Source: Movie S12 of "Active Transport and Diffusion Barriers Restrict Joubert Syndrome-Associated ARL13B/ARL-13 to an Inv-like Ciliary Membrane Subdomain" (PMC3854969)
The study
The authors ask how ARL-13, a membrane-associated small GTPase linked to Joubert syndrome, is targeted to and kept in part of the cilium of worm sensory neurons. They compare wild-type worms with mutants in ciliary transport and ciliopathy genes.

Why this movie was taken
It tests ARL-13 mobility within the cilium by fluorescence recovery after photobleaching (FRAP). Early adult worms, immobilised with microspheres on agarose, express ARL-13::GFP (shown in white). A 488 nm laser pulse bleaches part of the ciliary middle segment signal; imaging is by spinning disk microscopy. The partial-cilium experiments in the paper use phasmid (tail) neurons; the caption does not name the cell here. Left pair: wild type (WT). Right pair: dyf-6, mutant for the intraflagellar transport protein IFT46. Each pair shows a proximal bleach and a distal bleach; red dashed boxes appear to mark the bleached region. The clock, apparently min:s, runs from -00:05 (before the bleach) to 02:52. Scale bars 1.5 µm.

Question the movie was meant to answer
How does the ARL-13::GFP signal in the bleached and unbleached parts of the cilium change over time, and does this differ between wild type and dyf-6?

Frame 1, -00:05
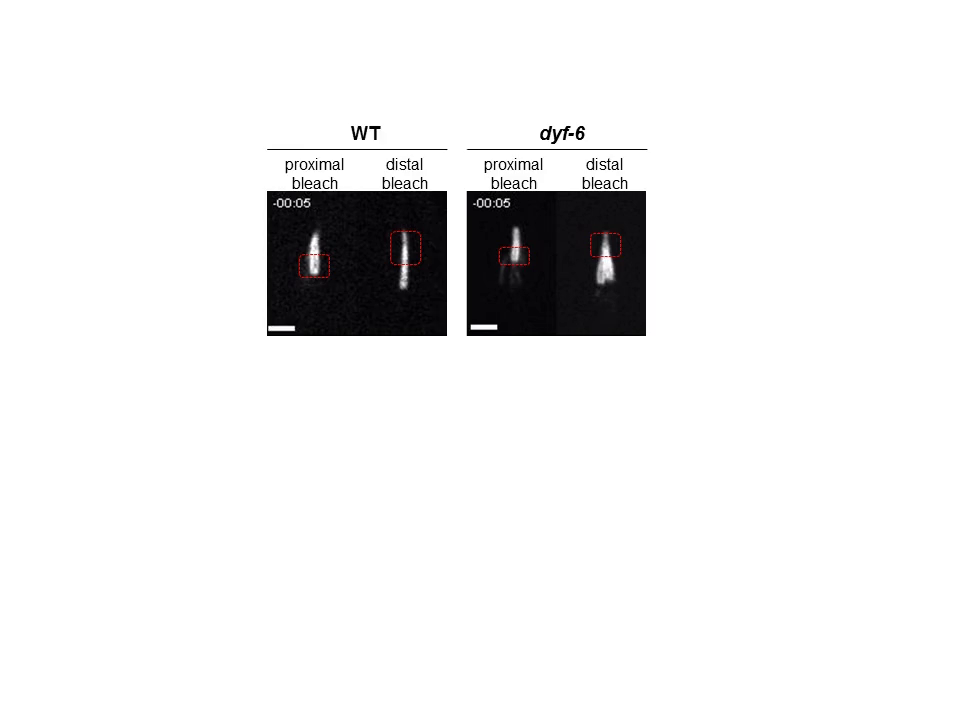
ARL-13, a small GTPase held on the ciliary membrane by lipid anchoring, fills a discrete stretch of these sensory cilia before the bleach. In amphid and phasmid channel cilia, a transition zone at the base leads into a middle segment of doublet microtubules, then a thinner distal segment of singlets. From other work, ARL-13 occupies the doublet region and is excluded from the transition zone (PMC4263411, PMC3555713), and intraflagellar transport (IFT) carries cargo along the axoneme. DYF-6/IFT46 belongs to IFT-B, needed for anterograde transport; IFT-B mutants have truncated cilia.

The wild-type cilia carry ARL-13::GFP as rods about 2.4 and 3.1 µm long that end abruptly at the base, consistent with confinement to the middle segment. In dyf-6, ARL-13 still concentrates in the cilium, but not evenly: in the cilium due for proximal bleaching the base is about 1.7 times as bright as the tip. Faint strands below it are probably ARL-13 on the periciliary membrane, where other IFT-B mutants accumulate it strongly (PMC3555713). The splayed signal in the distal-bleach mutant is probably two cilia converging, as the paired phasmid cilia do.

Bleaching one end tests mobility: if ARL-13 moves within the cilium, the bleached part should brighten as the unbleached part dims. Resupply from outside would restore signal without that loss. The mutant asks whether intact IFT is needed.

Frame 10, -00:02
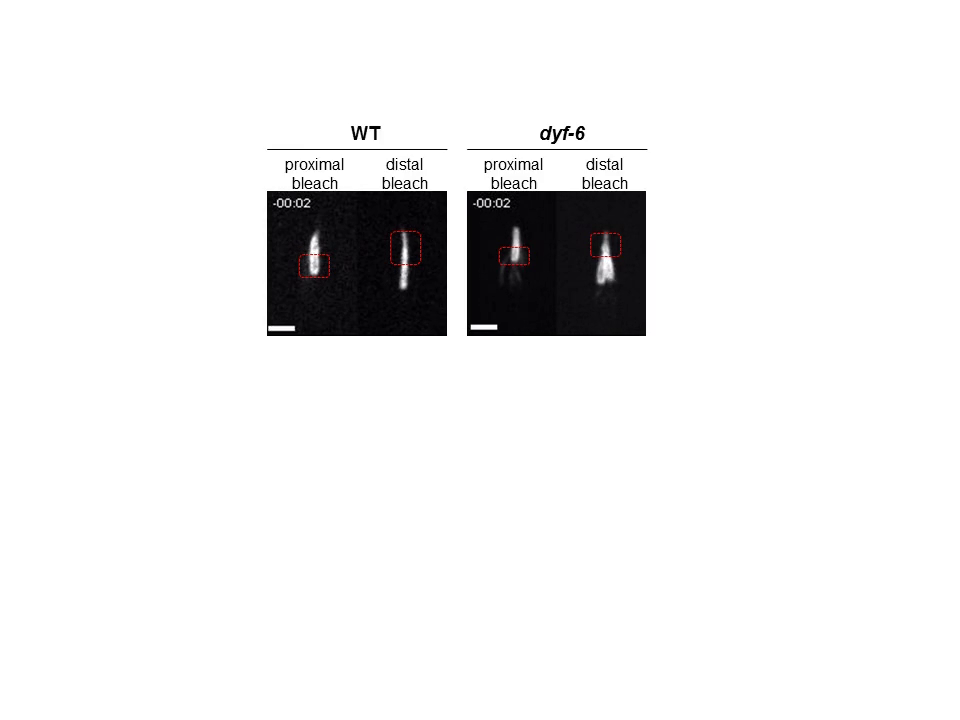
ARL-13 is at steady state in all four cilia. Over these three seconds before the bleach, neither the wild-type rods nor the dyf-6 cilia change visibly in length or brightness, and the faint proximal strands in the mutant persist. The imaging light alone is therefore not noticeably bleaching the GFP on this timescale, and the worms are holding still, so a sudden loss inside the boxes can be credited to the laser pulse.

A constant profile does not mean the molecules are immobile. Individual ARL-13 proteins could be diffusing along the membrane or riding IFT while equal numbers move each way, and uniform labelling hides that exchange. In other work, IFT trains cross the middle segment at about 0.7 µm/s, so one could travel roughly 2 µm in this interval. No moving ARL-13 clusters stand out here, but the dense signal and coarse sampling could mask them.

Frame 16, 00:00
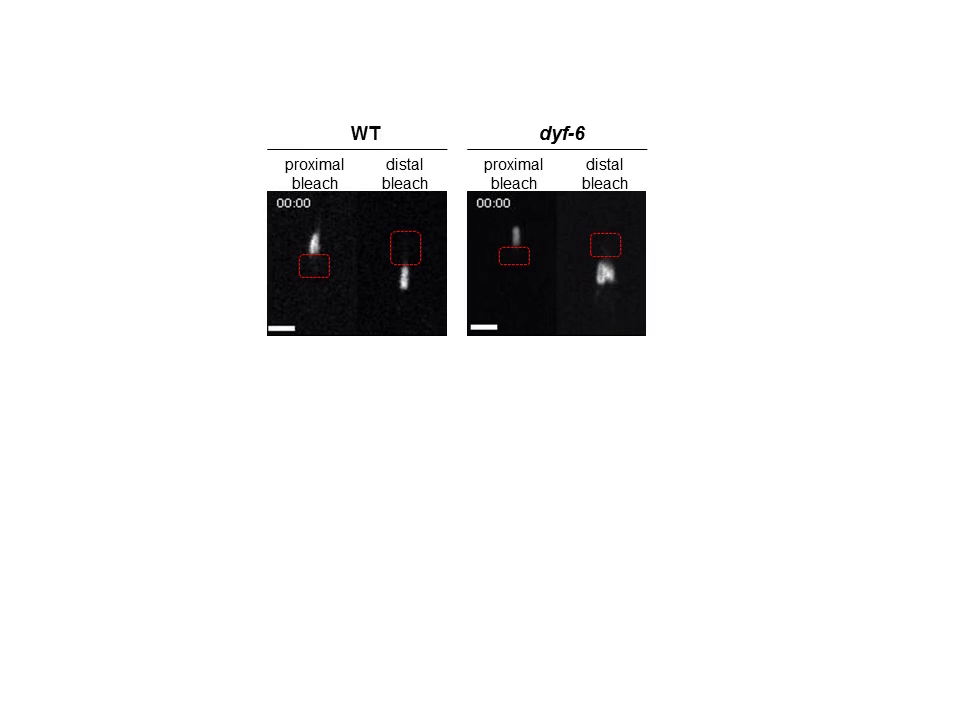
The laser pulse has destroyed GFP fluorescence at one end of each ARL-13 pool, while the protein itself presumably stays in place, dark. Both wild-type cilia keep a bright half beside a nearly black one, and the boundary is sharp. ARL-13 therefore did not mix along the cilium during the pulse, as a freely soluble protein could over about 3 µm in under a second. This fits slower movement on the membrane, but does not yet separate diffusion from IFT.

Some loss reaches beyond every box, and most in dyf-6. The spared halves keep about 75% and 88% of their signal in wild type, but only about half in the proximally bleached mutant and two-thirds in the distally bleached one, whose dark zone extends about 0.3 µm past its box. Stray laser light is the likeliest cause, though some ARL-13 may have moved through the beam. The strands below the proximally bleached mutant vanish completely although they lie outside the box, so the beam probably reached further on that side. The surviving base in the distal-bleach mutant shows two lobes, supporting two converging cilia. Recovery should be judged from this new baseline.

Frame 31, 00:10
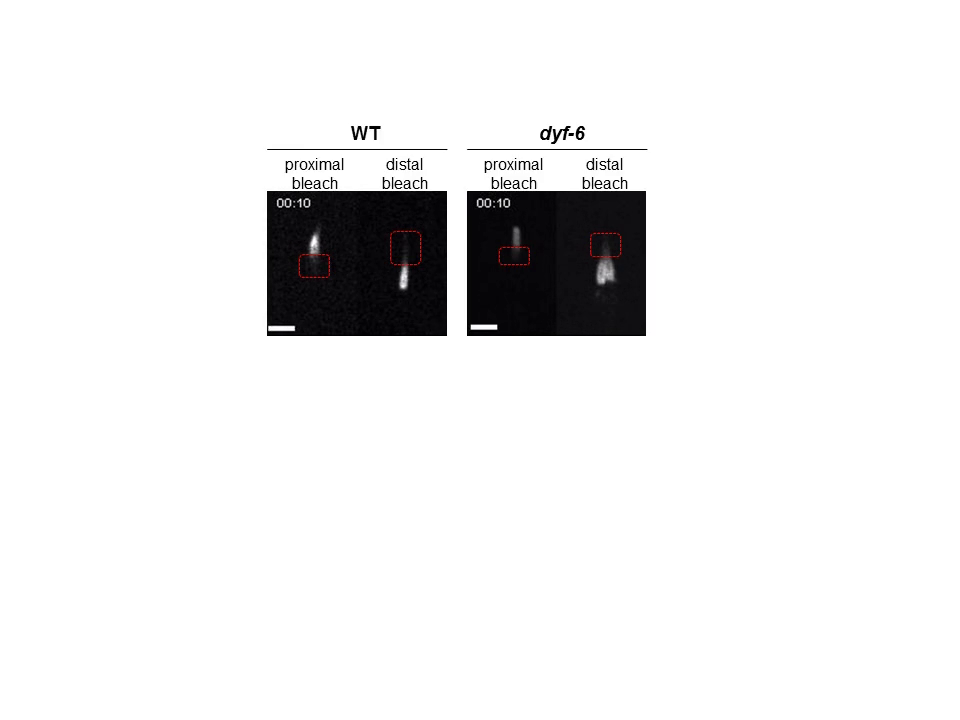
ARL-13 is beginning to spread from the surviving half of each cilium into the bleached half, further in dyf-6 than in wild type. In both wild-type cilia, faint signal now reaches past the once-sharp bleach boundary, fading with distance. The dyf-6 cilia do the same with a larger gain: a dim tail extends proximally from the spared tip, and a haze extends distally from the spared base. Scaled to each cilium's own pre-bleach pattern, the bleached part rises from about 5% to 15% of the spared part's level in the mutant, against about 6% to 10-12% in wild type.

The spread runs both tipward and baseward and is strongest beside the unbleached pool, so its likely source is ARL-13 already in the cilium, not new protein from the dendrite. The spared tip of the proximally bleached mutant has already lost about a tenth of its light while the cilium's total barely changes, as internal exchange predicts. The wild-type spared halves change less clearly.

IFT trains at 0.7 µm/s would cross a box in about two seconds. The slow creep favours diffusion along the membrane, roughly 0.01 µm²/s in dyf-6 and less in wild type, although sparse IFT-carried molecules could go unseen. This local movement therefore does not require IFT46.

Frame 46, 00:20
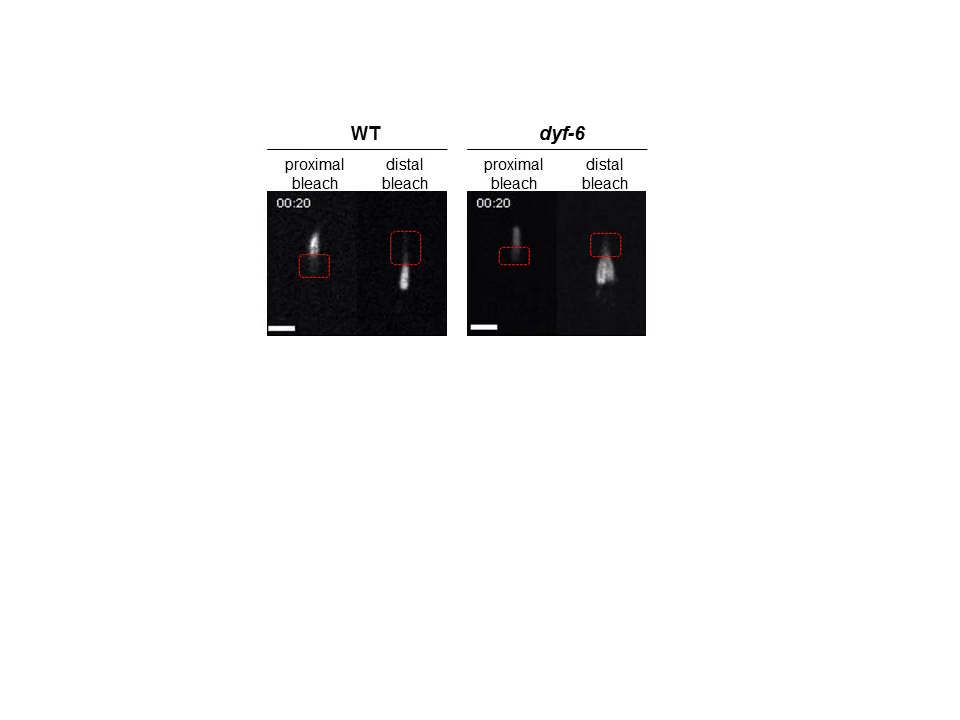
ARL-13 keeps redistributing within each cilium, and the two dyf-6 cilia are now clearly ahead of wild type. In the proximally bleached mutant the dim tail nearly doubles in brightness while its spared tip loses a further eighth, the paired gain and loss expected if the tip supplies the base. In the distally bleached mutant the haze above the spared base nearly doubles too and sharpens into a taper. In wild type the glow reaches a little further toward the base after the proximal bleach and tipward after the distal bleach, while the far ends of the boxes stay dark and the spared halves barely change.

The change is gradual, with no bright particle crossing a box. That fits diffusion, whose spread grows only about 1.4-fold as elapsed time doubles.

Wild type after the proximal bleach and dyf-6 after the distal bleach both lost about 1.3 µm of signal, so they compare fairly for distance: the bleached part stands near 16% of the spared level in wild type and 28% in the mutant.

In the distally bleached wild-type cilium, the spared pool borders the ciliary base yet still ends abruptly there. ARL-13 spreads more readily along the cilium than out of it, probably because the transition zone restricts exit.

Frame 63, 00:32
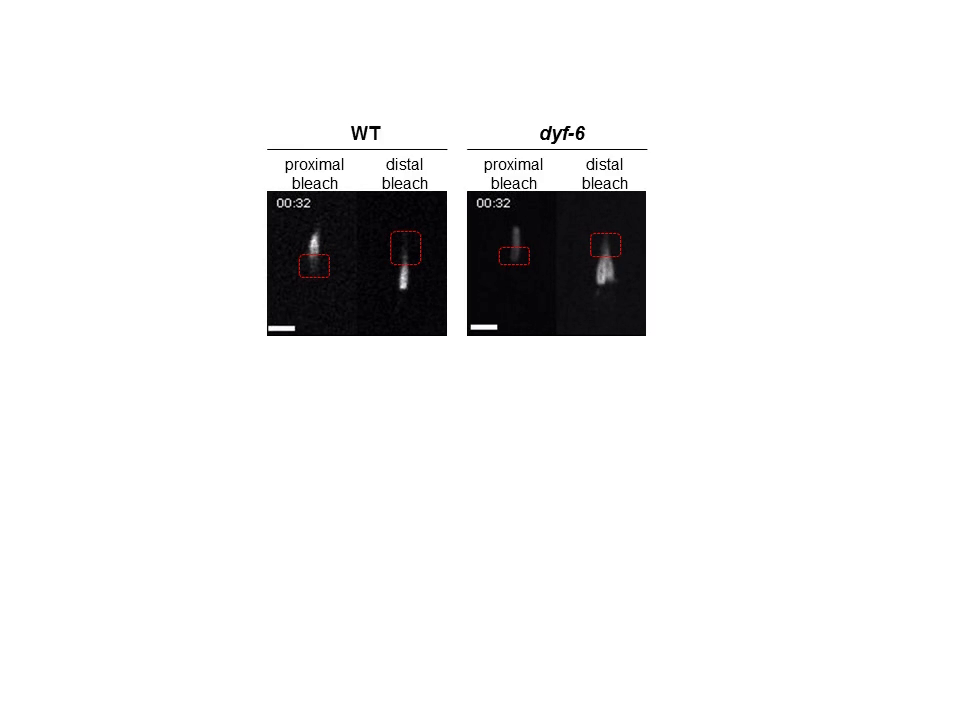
ARL-13 continues to spread down its own gradient, still substantially in dyf-6 and only slightly in wild type. In the proximally bleached mutant the tail now nearly spans the box and the spared tip dims by another 15%, so that, against the original pattern, the base rises from about a third to a half of the tip's level. In the distally bleached mutant the bleached part rises from about 28% to 41%, and the taper reaches further tipward. The wild-type cilia gain only a few percent, strongest beside the spared pool, and the far part of the larger distal box remains almost dark.

Distance explains part of this. Diffusion time grows with distance squared, so the roughly 1 µm mutant proximal box should fill sooner than the 1.9 µm wild-type distal box. It does not explain why the mutant with the 1.3 µm distal bleach is twice as far along as wild type with a 1.3 µm proximal bleach. In these individual cilia ARL-13 appears more mobile without IFT46, although the mutant signal is probably two overlapping cilia.

No separate signal builds up at the base after either proximal bleach, so entry from the dendrite still looks minor.

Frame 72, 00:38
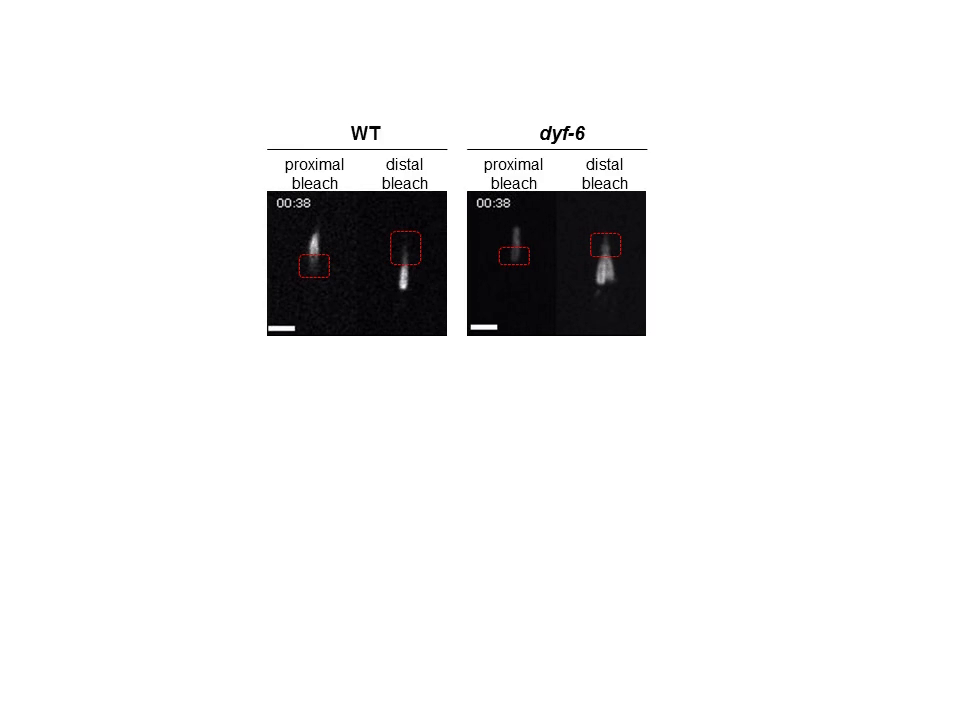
ARL-13 shows only small further exchange over these six seconds. The graded signal inside the wild-type boxes, the nearly even dim rod in proximally bleached dyf-6 and the taper above the spared mutant base all persist, each bleached part gaining only a few percent. This is what slow diffusion predicts: even at 0.01 µm²/s the spreading front should advance only about 0.07 µm between 32 and 38 s, below what the microscope can resolve. The even look of the mutant rod is not yet its original state, because its base was much brighter than its tip before the bleach.

Nor does a pulse of ARL-13 arrive in either genotype, which argues against bulk delivery by IFT. It cannot exclude occasional carried molecules, since a train could travel over a micrometre between samples.

In proximally bleached dyf-6, the faint strands below the cilium have not returned. Protein outside the cilium is therefore not visibly refilling from the dendrite on this timescale, although the original signal was weak enough that partial recovery could be missed.

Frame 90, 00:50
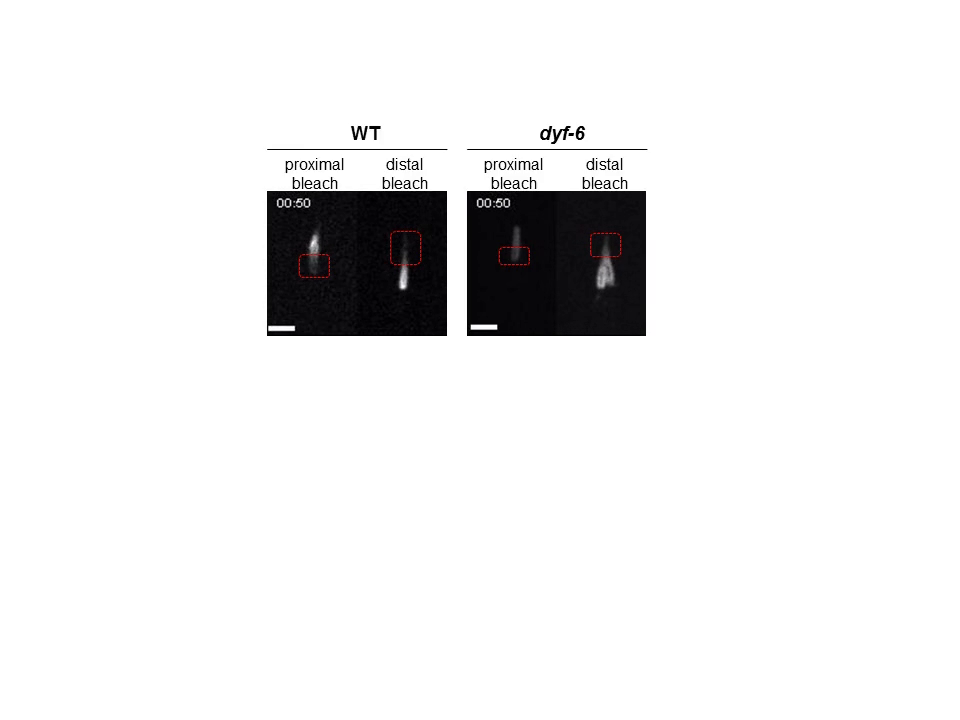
ARL-13 keeps levelling out within each cilium, again faster in dyf-6. In distally bleached wild type, the faint tail now reaches about halfway up the box, while its far end stays nearly dark. In the proximally bleached wild-type cilium, the glow toward the base persists, still dimmer than the spared tip, which has lost some light.

Proximally bleached dyf-6 looks even from tip to base. Its base held about 1.7 times the tip's signal before the bleach, so evenness means about 64% of the way back to its own pattern, not complete mixing. The short bleached stretch and a spared tip dimmed by stray light help it look even sooner. The rod still stops near the ciliary base with no visible spill below, suggesting that ARL-13 retention there survives loss of IFT46, though weak leakage would be hard to see.

The distally bleached dyf-6 cilia begin to slide toward the dendrite at about 00:43, by some 0.25 µm by 00:50, probably because the worm shifts. This moves the taper relative to the box without any movement of ARL-13 along the membrane. Measured along the cilium itself, the bleached part still rises, from about 46% to 57% of the spared level, and the two-lobed base remains much brighter.

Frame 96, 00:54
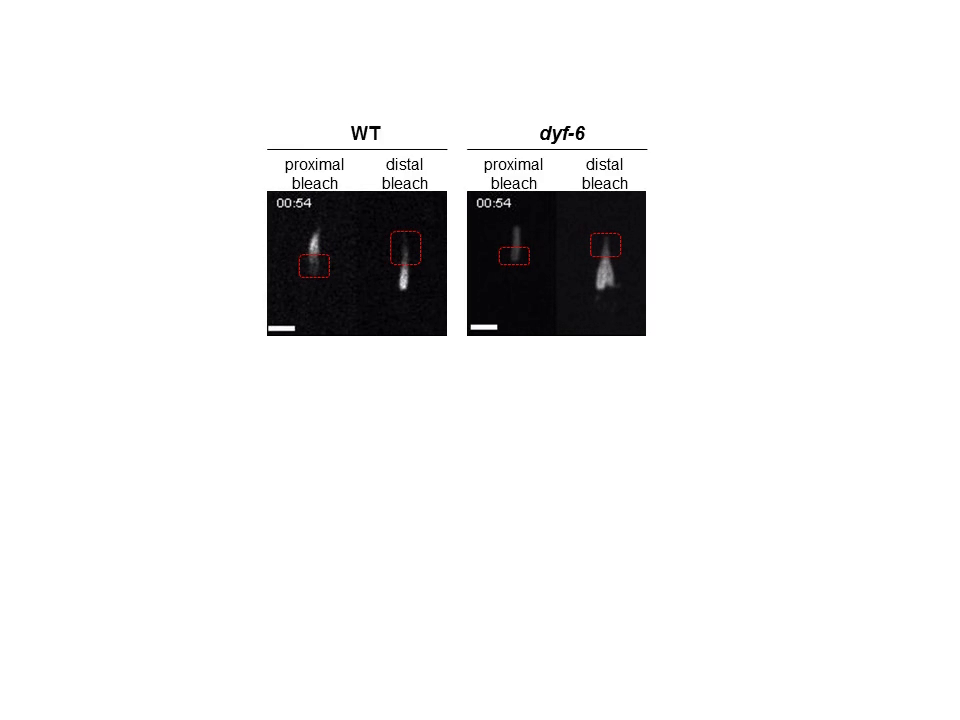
ARL-13 shows little net redistribution over these four seconds. The wild-type gradients still fade away from the spared halves, the proximally bleached dyf-6 rod stays dim and nearly even, and the taper above the spared mutant base holds. Even at 0.01 µm²/s the spreading front should move only around 0.04 µm now, so a stall and continued slow diffusion would look alike here.

The distally bleached dyf-6 cilia are still sliding toward the dendrite, by a further 0.07 µm or so. The two lobes of their base move together, which fits a shift of the whole tissue, not a redistribution of protein. Neighbouring cilia have separate membranes and would not share ARL-13. Faint signal also persists just below this base without growing, so there is no visible surge of ARL-13 out of the mutant cilium, although slow leakage could go unseen.

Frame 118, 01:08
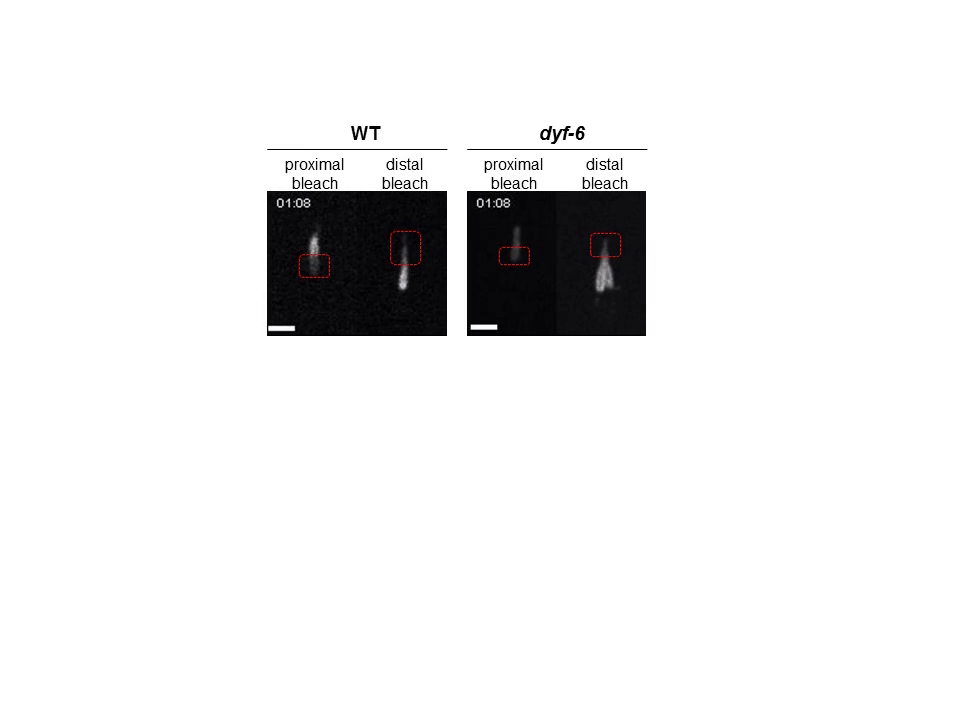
ARL-13 continues its slow levelling inside the cilium, most clearly now in proximally bleached wild type. Over these 14 s the spared tip falls by about an eighth while the bleached base gains slightly, so the tip's lead drops from nearly fourfold to about threefold. That pairing fits ARL-13 already in the cilium moving baseward, though the loss exceeds the gain, so focus, imaging bleach or leakage probably adds to it. After the distal bleach, wild-type signal also climbs in the near half of the box, but the pool remains far from even.

In proximally bleached dyf-6 the once-dark base is now slightly brighter than the spared tip. Diffusion from the tip alone into a uniform rod could not overshoot, but this cilium's base held more ARL-13 before the bleach, so the protein is returning to its original base-rich pattern. The whole rod also dims, through imaging bleach, slow leakage or focus, which the movie cannot separate.

The distally bleached dyf-6 cilia finish most of their slide, about 0.4 µm in all since 00:43. Allowing for it, their bleached part stays near 62% of the spared level, so the shorter-looking taper in the box is not loss of ARL-13.

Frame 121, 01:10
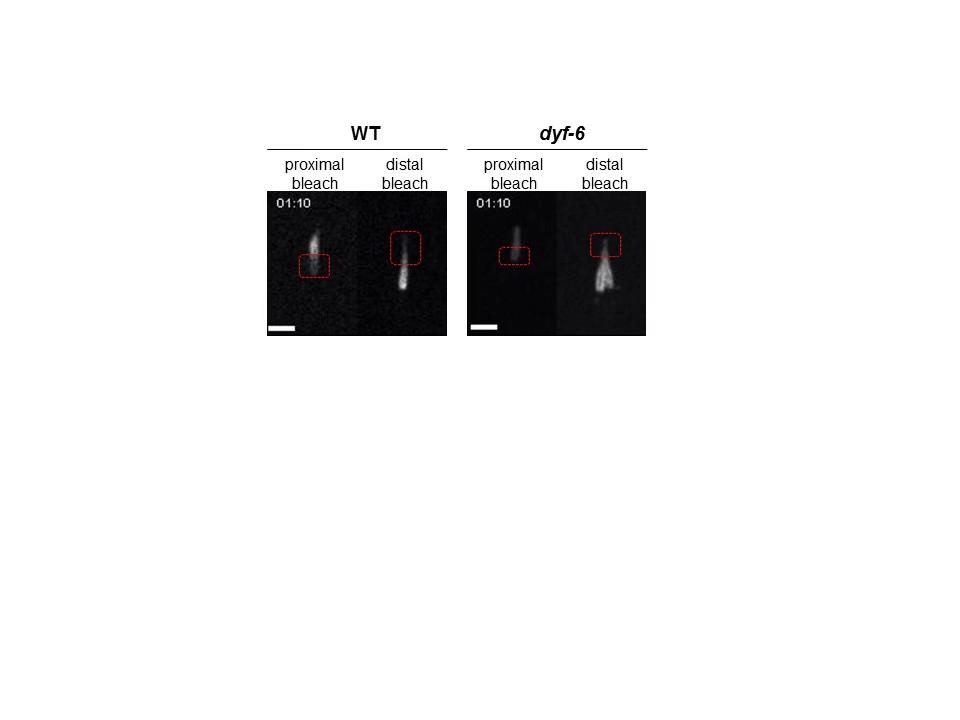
ARL-13 shows no net redistribution over these two seconds. Even at 0.01 µm²/s the front should advance only some 0.02 µm, so the differences here mostly measure flicker, about one percent of the pre-bleach signal from sample to sample.

The short gap does help in looking for IFT. A train at 0.7 µm/s would move about 1.4 µm, less than the length of the dark wild-type distal box, so a bright ARL-13 load entering at the first time point should still be inside at the second. No such particle appears, only the fixed gradient, which again favours diffusion, though a few carried molecules would be too dim to see. Both dyf-6 cilia also hold their profiles.

